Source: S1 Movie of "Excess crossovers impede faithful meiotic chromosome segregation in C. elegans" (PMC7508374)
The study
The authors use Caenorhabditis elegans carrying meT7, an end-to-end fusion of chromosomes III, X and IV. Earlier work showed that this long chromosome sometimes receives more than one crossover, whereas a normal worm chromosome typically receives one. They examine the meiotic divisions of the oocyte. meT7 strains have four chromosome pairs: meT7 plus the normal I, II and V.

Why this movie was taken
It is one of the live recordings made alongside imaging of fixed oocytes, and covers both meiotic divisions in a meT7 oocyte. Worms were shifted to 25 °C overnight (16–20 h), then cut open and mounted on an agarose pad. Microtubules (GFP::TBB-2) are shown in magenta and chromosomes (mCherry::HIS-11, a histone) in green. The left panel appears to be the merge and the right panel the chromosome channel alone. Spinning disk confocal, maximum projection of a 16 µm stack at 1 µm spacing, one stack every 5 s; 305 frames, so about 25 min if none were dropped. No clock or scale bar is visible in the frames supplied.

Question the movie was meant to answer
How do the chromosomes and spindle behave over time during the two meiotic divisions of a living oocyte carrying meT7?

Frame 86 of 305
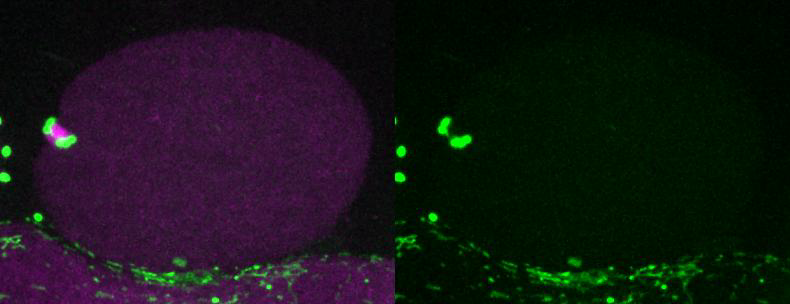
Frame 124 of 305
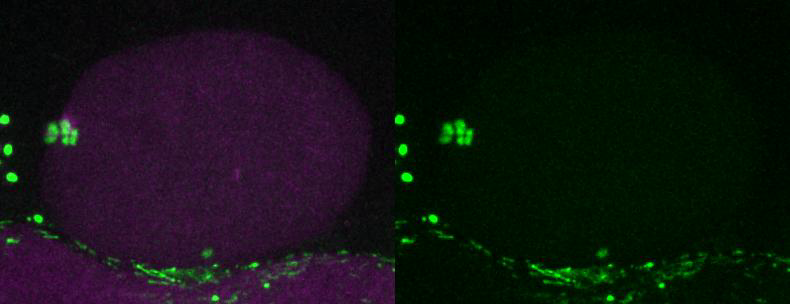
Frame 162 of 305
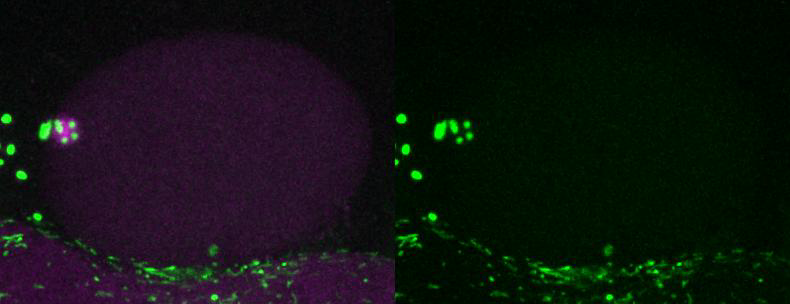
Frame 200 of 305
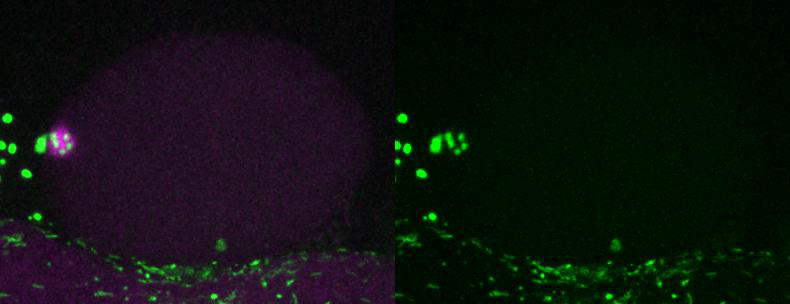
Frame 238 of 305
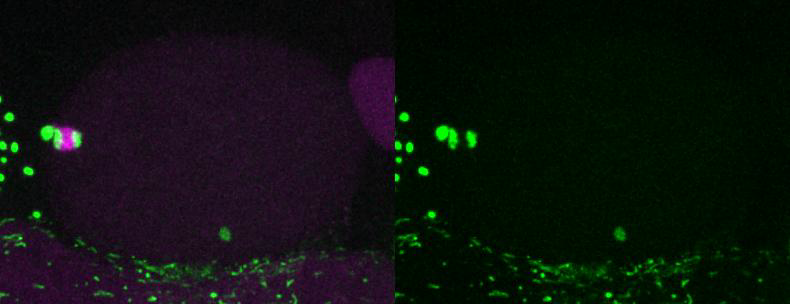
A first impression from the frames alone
A histone strand outlasts the anaphase I midzone and persists to the start of anaphase II. Seen: the broad chromatin link at frame 74 thins abruptly to a thread by about frame 83. The thread remains after midzone tubulin has gone (about 105-110). A strand then joins one end of the long retained body to the polar body chromatin until frames 218-219, while the other end of the same gap is nearly dark. Known: a meT7 pair can carry several crossovers, which may keep cohesion or entanglement in place. Inference: resolution has two steps, a fast release of most of the link and a residual connection lasting more than 11 min, through the time when the first polar body should be sealed. The meT7 identity is unproven. The notes report that a comparable bridge in S3 Movie fades earlier, so timing may vary between oocytes.

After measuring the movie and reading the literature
Leftover chromosome thread ties egg to polar body
In this one worm egg the discarded first polar body seems to stay tied to a chromosome in the egg from the first division into the second, which is what the authors say they chose this movie to show.

In this one oocyte the two chromosome sets of the first division part as a U, joined at one side, and the joint stretches into a thin bridge. Later the egg keeps one long chromosome body and several small ones, and the upper end of the long body lies linked to the polar body.

The tests against come first. There are no depth slices, membrane marker, chromosome tag or wild-type movie. Once the polar body and long body sit about 3 px apart, blur alone could supply much of the link: it exceeds estimated blur in only 5/18 frames at 126-143, 24/63 at 144-206 and 6/13 at 207-219. My first end-to-end comparison was unfairly constructed and overstated the contrast.

What survives is lopsidedness. With the same measure at both ends, the upper link is brighter in 18/18 and 62/63 frames up to 206, then in 8/13. At matched gap widths it is brighter in 13/13, 5/6 and 3/6. At frames 93-112, as midzone tubulin disappears, the link is above mean blur in 20/20 frames but above the stricter 95th percentile in only 5. Frames 113-125, when the masses turn and touch, break the proof of continuity.

Two details in the original finding do not hold. Thinning is fastest at frames 74-82 and then slows to frame 98, but starts from saturated pixels, so two molecular steps are not needed. And frame 219 is when the sister sets part, not a demonstrated end of the tether: the polar body and near sister set form one mass in 11/11 sampled frames from 220 to 302, whereas in S3 they are separate in 11/11. Contact rather than tether cannot be excluded after about 224. S3's bridge fades to the lowest level tested by 176-198; S2 shows another defect.

The paper reports the tether directly: the S1 legend gives 5 of 14 movies, Fig 6A row v appears to show this oocyte, fixed oocytes show it in Fig 5B and a second fusion shows it in S5 Fig. Wild type was normal in 15/15. It also reports extrusion of the tether in 4/8 bridged oocytes and discusses cohesion and recombination intermediates as causes. Similar linkages were filmed earlier in slx-4 oocytes.

The persistent tether is probably real and already published. Its meT7 identity is inferred, its molecular cause is untested, and only the brightness curve of one oocyte is additional.

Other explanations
1. Blur or overlap of close masses at different depths, with no strand (about 0.1). For: blur test mostly not passed at 126-219. Against: at matched gaps the upper end is still brighter in 13/13 frames at 126-143 and 5/6 at 144-206; S3 shows a clean gap in the same kind of projection.
2. The bridge broke at about 105-125 and the polar body later lay against or re-touched the long body (about 0.1). For: link only 22-41 levels at 105-112 and masses touching at 118-122. Against: above mean blur in every frame from 93 to 112.
3. Two-step molecular release (about 0.1). For: loss is fastest at 74-82 and slower later. Against: saturation, stretching and blur give the same curve.
4. Tether resolved exactly at frame 219 (about 0.1). Against: 11/11 sampled frames joined afterwards, though contact could mimic this.
5. A normal chromosome, not meT7 (about 0.25). Against: it is the longest retained body, and 15/15 wild-type oocytes were normal. No tag.

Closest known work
PMC7508374 (source, opened) is the nearest: same movie and same conclusion. Nothing qualitative is left as new; only the brightness time course in one oocyte.
PMC6007928 (opened at passages): live histone imaging in slx-4, linkages in 9/14 embryos in meiosis I and 4/14 in meiosis II; 19/19 in lem-3; slx-4 in meiosis II. Same class of linkage, caused by unresolved recombination intermediates rather than a chromosome fusion.
PMC4174578 (opened at passages): two-step cohesin release; no such tether in the passages read.
PMC4412107 (opened by search words, no match): not used.
PMC5820297 (abstract only): LEM-3 cuts mitotic bridges at the midbody.
PMC7760350 (abstract only): ascidian polar body tethered at the midbody site.

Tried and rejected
Threshold splitting of the largest components failed at frames 140-249 and on a first S3 pass; S3 was redone with the corner excluded. The row-wise gap comparison of a check used a maximum at one end and a minimum at the other, so it is unfair and was replaced by a check. The claim that blur is excluded was dropped after a check. Abrupt two-step thinning and an end at 218-219 were not confirmed. The claim that a visible strand, rather than contact, continues after 224 was dropped. Duplicate frames were looked for and not found.

